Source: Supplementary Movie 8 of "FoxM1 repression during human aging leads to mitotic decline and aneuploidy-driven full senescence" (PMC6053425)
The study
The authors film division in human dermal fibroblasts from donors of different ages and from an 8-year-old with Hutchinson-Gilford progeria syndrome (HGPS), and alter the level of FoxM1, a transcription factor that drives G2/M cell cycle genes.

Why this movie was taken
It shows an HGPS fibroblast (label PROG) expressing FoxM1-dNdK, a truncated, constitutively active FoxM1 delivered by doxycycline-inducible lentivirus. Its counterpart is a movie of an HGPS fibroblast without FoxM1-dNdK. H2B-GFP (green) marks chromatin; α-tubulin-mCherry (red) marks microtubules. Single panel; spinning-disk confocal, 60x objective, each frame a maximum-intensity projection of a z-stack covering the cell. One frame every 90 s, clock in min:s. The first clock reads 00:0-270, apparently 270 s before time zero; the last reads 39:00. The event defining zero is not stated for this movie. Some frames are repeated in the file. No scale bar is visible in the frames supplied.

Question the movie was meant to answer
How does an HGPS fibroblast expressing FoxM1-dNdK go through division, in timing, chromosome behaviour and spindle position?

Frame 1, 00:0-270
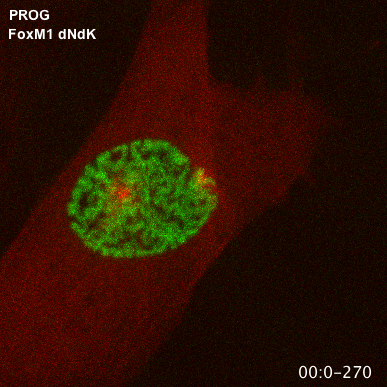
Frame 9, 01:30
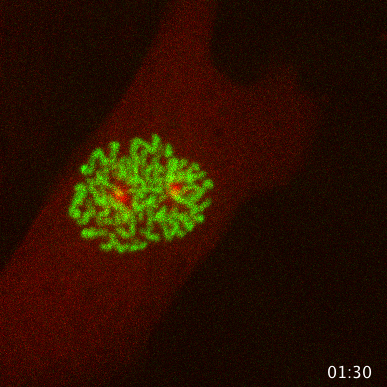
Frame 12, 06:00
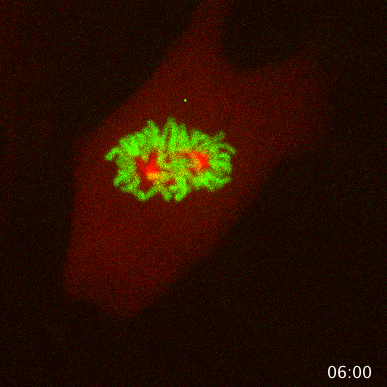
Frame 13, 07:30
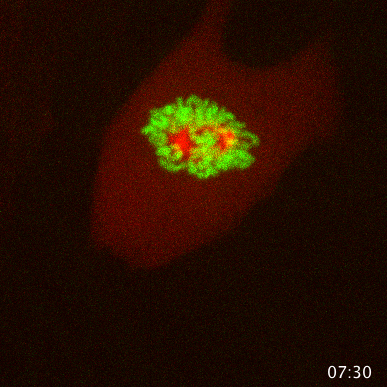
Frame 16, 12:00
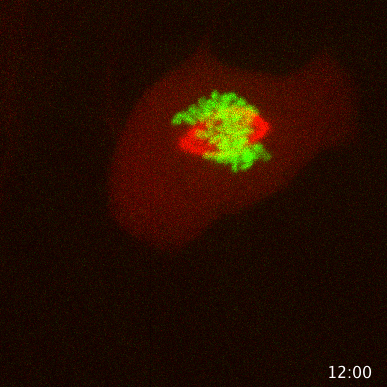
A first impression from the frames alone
One centrosome burrows into the nucleus while the other stays almost still. Seen: the centrosome in the notch travels from the nuclear rim well inside the chromatin outline, doing nearly all of the pole approach, while the centrosome over the nucleus hardly moves. The notch is already deeper at -90 s, when tubulin is still excluded from the nucleus. Established: microtubules and dynein can invaginate the prophase envelope, and progerin alters the lamina. Inference: such a one-sided, deep invagination may reflect a locally soft or altered lamina, or unequal centrosome activity, and may choose the site where the envelope first fails.

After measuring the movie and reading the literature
One spindle pole sinks into the nucleus first
Just before this progeria cell's nuclear envelope breaks, one spindle pole moves from the nuclear edge to well inside the nuclear outline while the other barely moves; dented nuclei also appear in a non-progeria cell of the same paper and one-sided pole movement is published for another human cell line, so nothing here points to progeria as the cause.

Three things the claim needs could not be tested: the lamina, the third dimension and the motor. What follows concerns movement and outline only.

As this progeria fibroblast nears envelope breakdown its two poles come together almost entirely because one moves. With drift removed, the centrosome at the rim travels about 35 px (about 4 um, by an eye-read scale bar) and the other about 6. The mover goes from 9 to 45 px inside the chromatin outline. The first reader's description is right for this one cell.

'Burrowing' is less certain. A slit leads from the rim to the centrosome, but its deepening depends on threshold, other gaps at the edge are as deep by -90 s, and chromatin lies above or below the centrosome. Tubulin exclusion weakens at -90 s (0.78 against 0.65) and is lost by 0 s (1.18), so the last half of the inward travel spans breakdown.

Does it repeat? A dent at a pole appears in 2 of 4 other prophase movies: the HGPS control, and an 87-year non-HGPS cell with FoxM1-dNdK. Before breakdown the dents are of similar size (7.2 and 8.1 px, against 6.7 here). HGPS is therefore not required for a dent. The counts also cut the other way: both HGPS cells have a notch, the neonatal cell has none, the non-HGPS dent holds both poles, and that cell shares FoxM1-dNdK with this one. The strongly one-sided approach repeated in 0 of 3 tracked cells; an 87-year cell showed a two-fold difference. Single cells cannot give rates.

Nothing supports the idea that the notch sets where the envelope fails: tubulin is not higher near it, although aster light weakens that test. Aster peaks are nearly equal.

The source paper prints the start and end of this event in Supplementary Fig. 9a without comment; text, supplement and reviews are silent. The nearest paper I opened reports one centrosome moving farther than the other and congression under the nucleus in U2OS cells. Another credits centrosome-driven invaginations to work since 1997.

I judge it about 75% likely that this is ordinary prophase pulling and denting. It looks one-sided because the other pole was already over or under the nucleus, where any dent would point along the optical axis; that last part is inference. What remains new is one HGPS example, with no evidence for a progeria cause.

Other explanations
Geometry (can coexist with the best explanation):
1. C1 slides over or under the nucleus with little burrowing: about 35%. For: chromatin over C1 at -90 s; inlet no deeper than other gaps. Against: a visible slit with tubulin runs from rim to C1.
2. The last 17 px of depth follows envelope failure: about 60%. For: tubulin inside at 0 s. Against: 90 s sampling cannot order the two.
Cause (alternatives):
3. Progerin-altered lamina yields locally: about 6%. For: both HGPS cells (2 of 2) show a notch; the neonatal cell does not. Against: a dent of similar size in a non-HGPS cell (8.1 against 6.7-7.2 px); progerin thickens the lamina in places in HGPS interphase nuclei. No lamin marker.
4. FoxM1-dNdK promotes dents: about 4%. For: both FoxM1-dNdK cells (2 of 2) show one. Against: the HGPS empty-vector cell has one too.
5. Unequal centrosome activity: about 10%. For: C2's aster looks larger at -270 s. Against: peak signals near equal, 162 against 180, then 187 against 186 at -90 s.
6. Drift or duplicate frames: under 2%.

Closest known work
Nearest: PMC7262599 (passages read). Same: before breakdown, centrosomes move to a central place under the nucleus, one moving much farther than the other, without significant link to centrosome age. Differs: U2OS; congression induced by Eg5 inhibition in Cdk1-arrested cells; envelope dents not its subject.
PMC10791920 (passages read): dynein loading on the envelope positions centrosomes; credits centrosome-mediated invaginations at G2-M to Georgatos 1997, Beaudouin 2002, Salina 2002, Turgay 2014. Those originals not opened. Differs: RPE-1.
PMC8014196 (passages read): review, reference list names Georgatos 1997 and Beaudouin 2002.
PMC5029735 (passages read): HGPS mitosis in fixed cells; interphase HGPS nuclei have invaginations; no one-sided prophase dent in the passages read.
PMC2850381, PMC10338514: abstracts only, not opened.
Left as new: only one HGPS example of strongly one-sided approach; no new mechanism.

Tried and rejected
Drift as the cause: rejected. Steady notch deepening: threshold-dependent. Slit unique to C1's path: not shown at -90 s (the test gave no value for frame 4, C1 being beyond the search radius). Tubulin entering first at the notch: not seen. Unequal asters: not supported by peak signals. HGPS as a requirement for a dent: rejected by 1 non-HGPS cell. Withdrawn from my first draft: that the non-HGPS dent is the deepest of all; its 17.7 px value is at 0 s, after tubulin entry, and before that the dents are alike (6.7-8.1 px).

